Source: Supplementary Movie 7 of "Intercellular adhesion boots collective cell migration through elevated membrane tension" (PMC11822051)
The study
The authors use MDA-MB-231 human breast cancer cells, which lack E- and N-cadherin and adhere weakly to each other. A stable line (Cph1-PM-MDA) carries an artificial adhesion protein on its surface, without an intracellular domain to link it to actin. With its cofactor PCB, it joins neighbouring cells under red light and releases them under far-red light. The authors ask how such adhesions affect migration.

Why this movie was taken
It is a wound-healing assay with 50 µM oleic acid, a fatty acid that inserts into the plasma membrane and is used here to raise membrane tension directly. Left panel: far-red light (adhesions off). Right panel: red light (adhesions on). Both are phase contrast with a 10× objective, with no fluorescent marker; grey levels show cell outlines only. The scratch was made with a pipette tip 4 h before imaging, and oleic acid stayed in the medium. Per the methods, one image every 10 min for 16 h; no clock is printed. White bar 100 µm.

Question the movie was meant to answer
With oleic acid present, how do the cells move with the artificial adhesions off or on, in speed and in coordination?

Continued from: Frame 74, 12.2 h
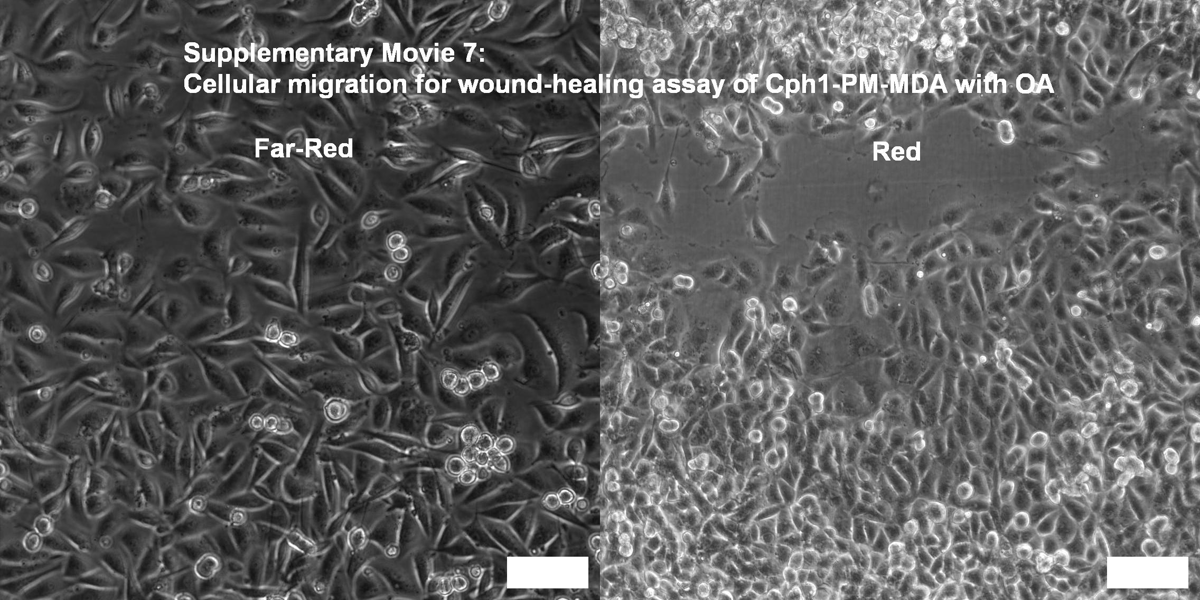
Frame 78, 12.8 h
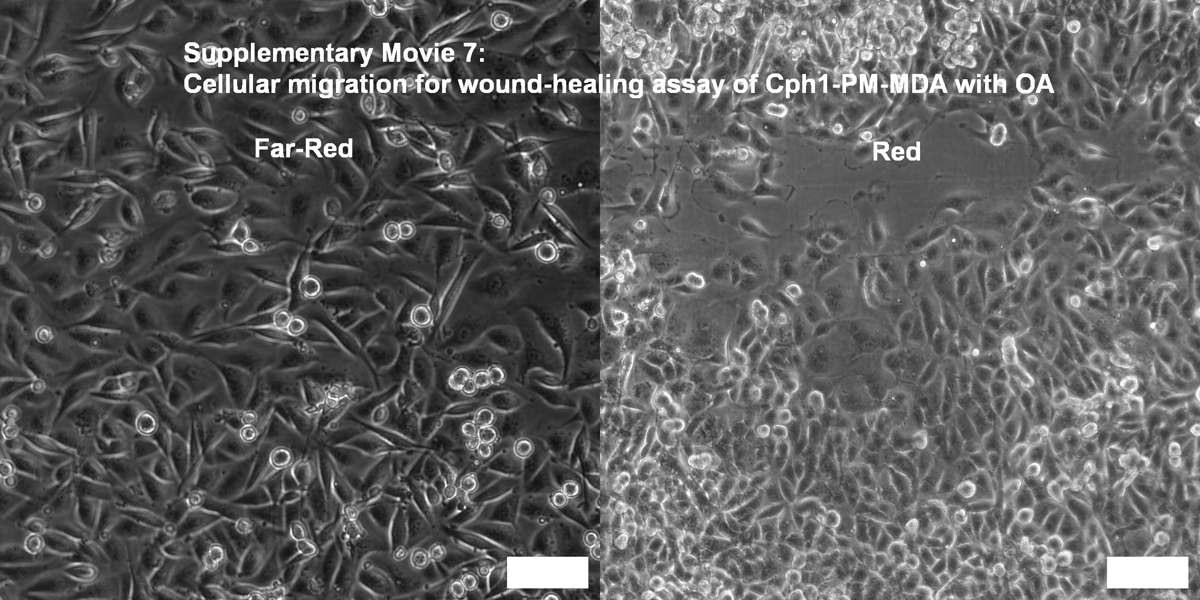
The far-red cells go on drifting toward the former wound, at about 15 µm/h near it, while several also change shape abruptly. Several round up within 10-20 min, including one beside the close pair of spindles, which still point toward the wound. Such fast rounding suggests mitotic entry, and one newly round cell is replaced by a probable doublet. Another round profile appears to shift roughly 60 µm in 10 min, too fast for crawling, so a loosely attached cell may have drifted, unless two different cells are involved. Deeper in, the large round cell becomes lobed, then ragged and granular; blebbing around division or death could both explain that. The deeper clump loses cells from one side, some of which become irregular, perhaps re-attaching, while the nearer clump stays put.

The red gap now closes faster: its open area falls by about a third to a half in 40 min, although the packed sheet behind advances only about 5 µm. Cells at both edges do the work. Opposite-margin cells spread broad, thin lamellae into the gap, and front cells of the sheet send out a broad lamella and a spindle from the other side. One opposite-margin cell swells into a bright-edged, raised shape that then shrinks. Lamellar spreading by individual edge cells is thus what closes the gap with oleic acid.

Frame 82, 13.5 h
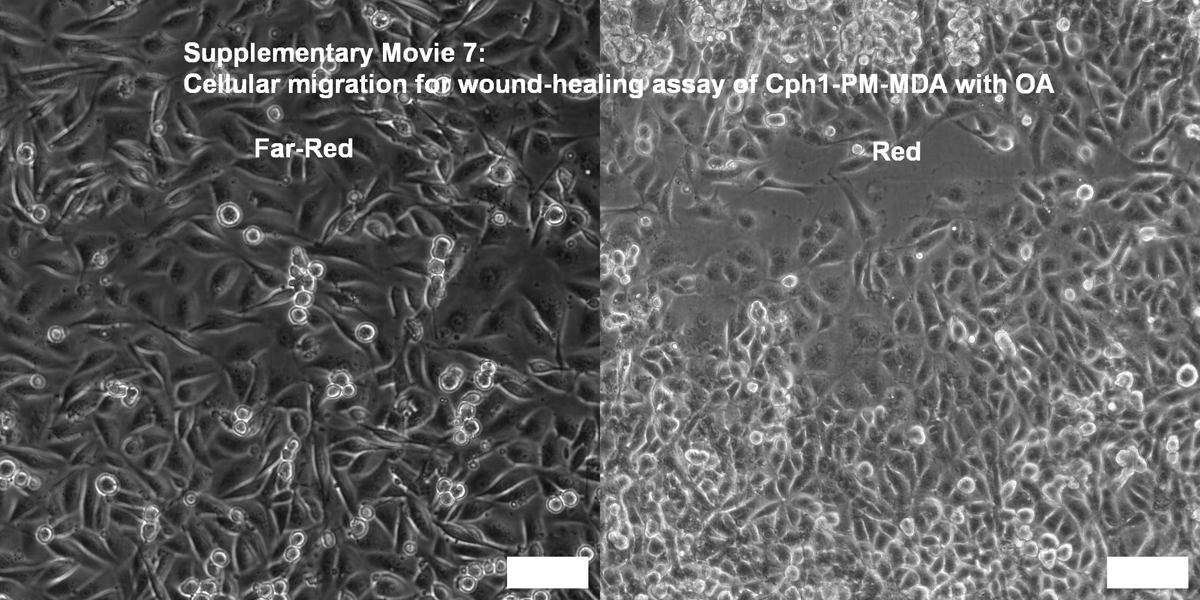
The far-red cells now show a burst of division-like behaviour on top of a slow drift toward the former wound. The round cell beside the spindle pair turns ragged and blebbed within 10 min, then resolves into smooth bodies lined up along a spindle. Another cell at that spindle's tip rounds up and becomes two-lobed. Nearby, a single round cell becomes a doublet, then part of a chain with the doublet already there. The deeper ragged mass also becomes smooth and multi-lobed, making blebbing around division likelier than the death considered earlier. In MDCK cells, cortical tension drives such blebs at the cell poles during cytokinesis (PMC8654997). Daughters staying round are probably slow to regain substrate grip, so they add little to filling yet; open patches persist. The nearer clump breaks apart.

In red, the gap narrows further, by roughly 10-20 µm on average from both sides together and more where single cells reach into it. A front spindle points into it and elongated cells cross or border it, nearly meeting. The sheet behind remains closed and moves only about 5 µm, so this advance still comes mainly from individual protrusion at its edges.

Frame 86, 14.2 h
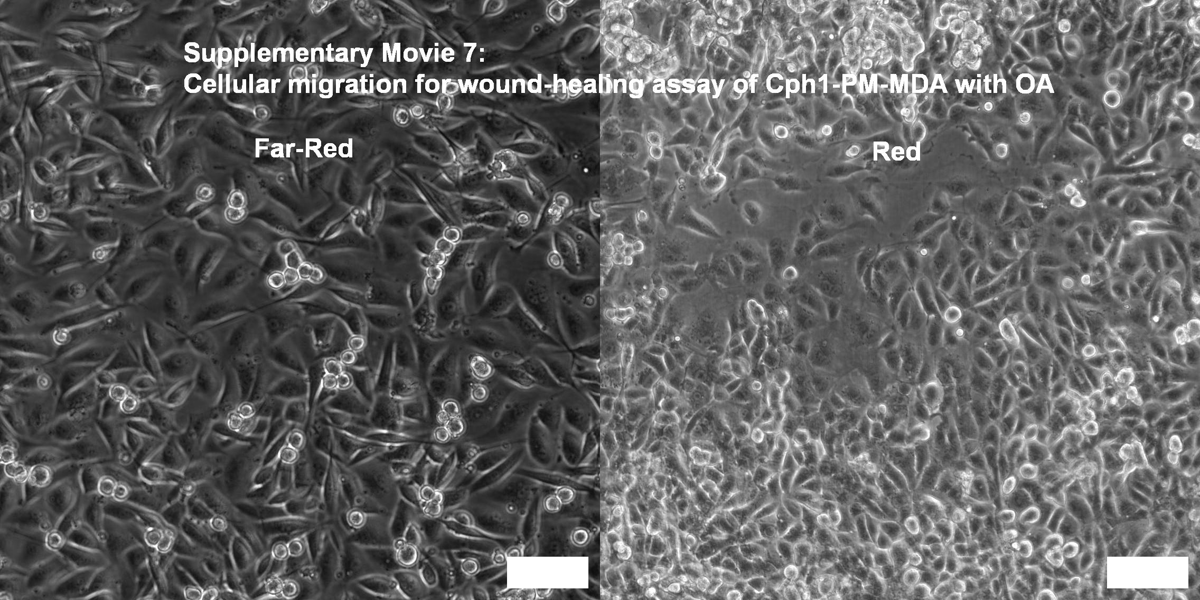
The far-red cells keep dividing, and their probable daughters regain substrate grip slowly. One large round cell becomes lobed and then a doublet within about 30 min. Another elongates and pinches into two round bodies that line up with an existing cluster. A third becomes a doublet near the upper edge, then turns ragged, probably through blebbing around division. Older chains smooth and rearrange but mostly stay round, contributing little to filling. Their contacts persist for tens of minutes with Cph1 off, so daughter-cell links or weak nonspecific sticking are likelier than Cph1 adhesion. Flat cells beneath change places but still drift toward the former wound at about 10 µm/h near it, so migration has slowed rather than stopped.

In red, the cells that nearly bridged the gap now spread within it: the long spindles shorten and flatten into broad cells that stay in the strip, which shrinks further although a clear part remains. Protrusion is thus being turned into covered substrate rather than withdrawn. Several cells behind the closed front stay roughly parallel, pointing toward the gap, consistent with local coordination from adhesion or crowding, though not with rapid closure.

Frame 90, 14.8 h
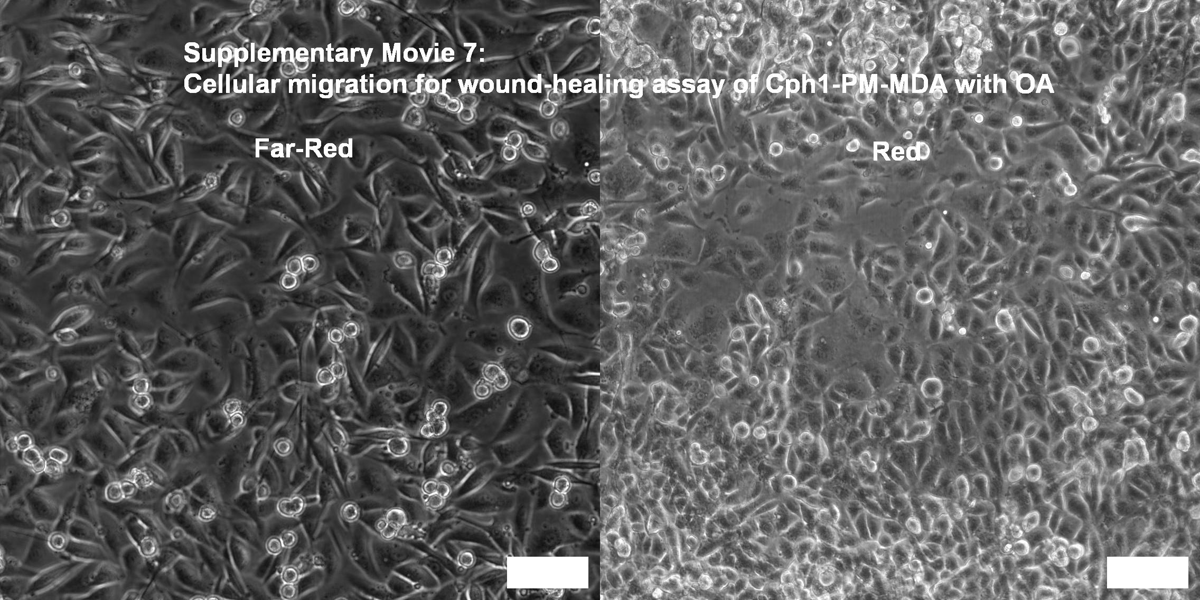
Far-red cells pass through division and begin to regain substrate grip. A flat cell rounds up within 10 min, stays round and smooth for about 20 min, then becomes a doublet, the timing expected of mitosis; a second has just rounded up nearby. The ragged cell near the upper edge resolves within 20-30 min into a smooth doublet, strengthening blebbing around division over death. One doublet in the former wound shrinks from view, and two older clusters lose round members. Some daughters are therefore probably flattening, although drift could also remove them. Flat cells still point in mixed directions, yet on average creep toward the former wound at about 7-11 µm/h near it.

In red, the remaining strip narrows as broad, flat cells spread in from both sides, leaving small clear patches; their thin edges are hard to measure. An elongated opposite-margin cell that reached into the gap rounds up beside a neighbour, and a small round group forms there, so retraction or division replaces its protrusion. The packed sheet behind moves only a few micrometres, so closure again comes mostly from edge cells spreading.

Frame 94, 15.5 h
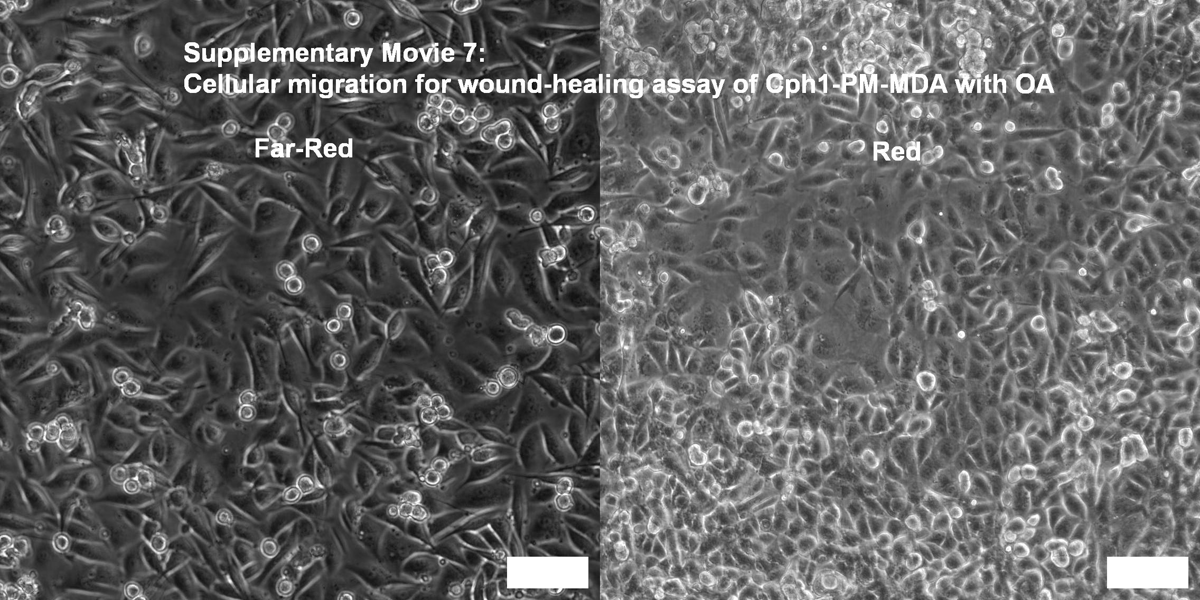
The far-red cells are now dividing and blebbing in many places on an already populated substrate. A pale spindle rounds up within 10 min, stays smooth briefly, then becomes ragged and multi-lobed about 20 min later, as expected if its cortex contracts strongly around cytokinesis. The large round cell seen earlier lengthens, then is replaced by a blebbed chain that partly smooths, while a new round cell appears beside it. An existing doublet also turns ragged and then compacts without clearly flattening, so damage, perhaps from prolonged oleic acid exposure, remains possible for some cells. Flat cells change angle locally and still creep toward the former wound at about 10 µm/h near it, too slowly to follow by eye over this interval.

The red cells leave the remaining strip almost covered by broad, flat cells, with a few thin spindles across its last clear patch. The opposite-margin cell that rounded up stays round while its neighbour becomes a blebbed mass, favouring division or damage over simple retraction. The packed sheet hardly moves: cells stay confined, through adhesion or crowding, while edge cells spread.

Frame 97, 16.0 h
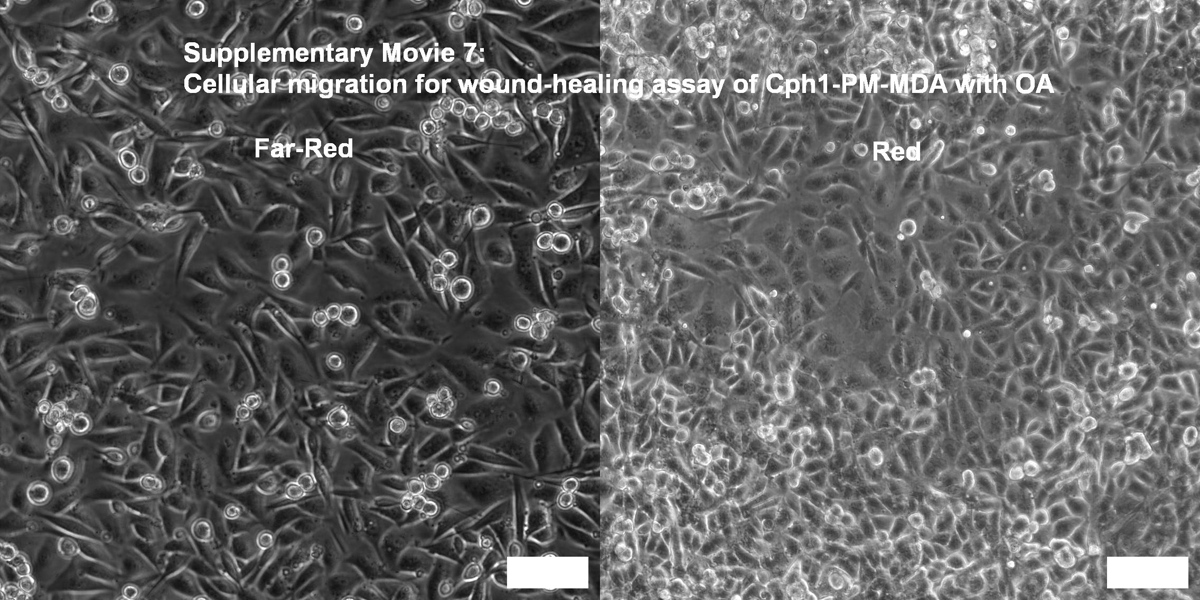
The far-red cells end the movie cycling through division on an almost filled wound, with only slow net travel, about 7-9 µm/h near the former wound. The ragged spindle becomes a smooth, elongated doublet within about 20 min, and the lobed doublet also smooths, which makes the damage suggested for it less likely. The round cell beside the blebbed chain turns ragged, then settles into a tight group. Two more cells round up near the spindle pair, while one round cell beside the front spindles flattens within about 20 min, showing that grip can be regained quickly.

In red, the last strip remains thinly covered and the packed sheet barely shifts. The round opposite-margin cell gains a second smooth body, favouring division over damage, and a bright round cell below the strip is replaced by a dimmer, probable pair starting to flatten.

Overall, with oleic acid, individual cells stay motile under either light. Far-red cells move faster but share less of their motion with neighbours, while the red sheet moves more slowly and more together. Its higher density, and the lack of a matched untreated comparison, leave the roles of Cph1 adhesion and membrane tension unresolved.

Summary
MDA-MB-231 cells close a wound mainly by individual actin-driven crawling, because neighbours barely hold one another. Cph1 can link their surfaces under red light but has no direct tie to actin, so it might change migration by restraining neighbours or through the membrane. Oleic acid was present in both conditions and did not stop crawling. By 7.0 h both main fronts had advanced roughly 160 µm. The far-red cells had scattered ahead as spindles and loose files, while the red sheet stayed mostly closed. From about 7 to 12 h, far-red cells filled the wound from both sides by changing places and directions, whereas the red sheet slowed and a gap remained at 11.5 h. From about 12 h, red edge cells spread broad lamellae from both sides, leaving the gap thinly covered by 16.0 h. From about 13 h, many far-red cells rounded, blebbed and formed probable daughter pairs, while the flat cells still crept toward the former wound at about 10 µm/h.

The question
The movie answers in part. Far-red cells behind the front move faster (about 17 versus 12 µm/h in the first 3.7 h, 13 versus 5-6 µm/h after 7 h), but red cells move more together: motion about 50 µm apart correlates at 0.67 versus 0.39 early and 0.33 versus 0.18 late. Because far-red motion is less directed, the fronts advance similarly until about 4-7 h; later the far-red wound fills sooner, helped by strays. Most of the shared motion is the common drift into the wound. The red sheet is denser, and each measured region then averages more cells, so crowding could explain much of this. In the paper's untreated movies (2, 4 and 5) the same measure gives about 11-13 µm/h early under either light, so a higher speed with oleic acid shows only in far-red, without tighter coordination. Movies 4 and 5, with sparser sheets, start about equally coordinated under red and far-red. These are separate, unmatched cultures, so this is suggestive only.

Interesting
First, single red cells outran their sheet; one crawled about 100 µm between 5.7 and 7.0 h behind a persistent lamella, then lost it. Red-lit cells keep their motility, so neighbours probably limit the sheet. I am moderately confident, from few cells. Tracking isolated and sheet cells at matched density, with and without PCB, would separate adhesion from crowding.

Second, many late far-red cells blebbed around probable division, and several then became smooth pairs. Untreated far-red cells in Movie 2 do the same within about 30-40 min, so oleic acid is not needed for it; cortical tension during cytokinesis is a known cause in MDCK cells (PMC8654997). Division is likely; whether oleic acid makes the blebs stronger is open. Chromatin and membrane markers with vehicle controls would test this.

Third, bright round far-red cells fall from about 40 early to about 16 at 8-11 h, then double to about 32 after 13 h. The early ones may be left from wounding; the late ones fit division with slow re-spreading. Untreated far-red cells in Movie 2 also become rounder late, so lipid stress is not required. The late rise is clear, its cause uncertain. Mitotic markers, re-spreading times and an oleic acid dose series under both lights would help.

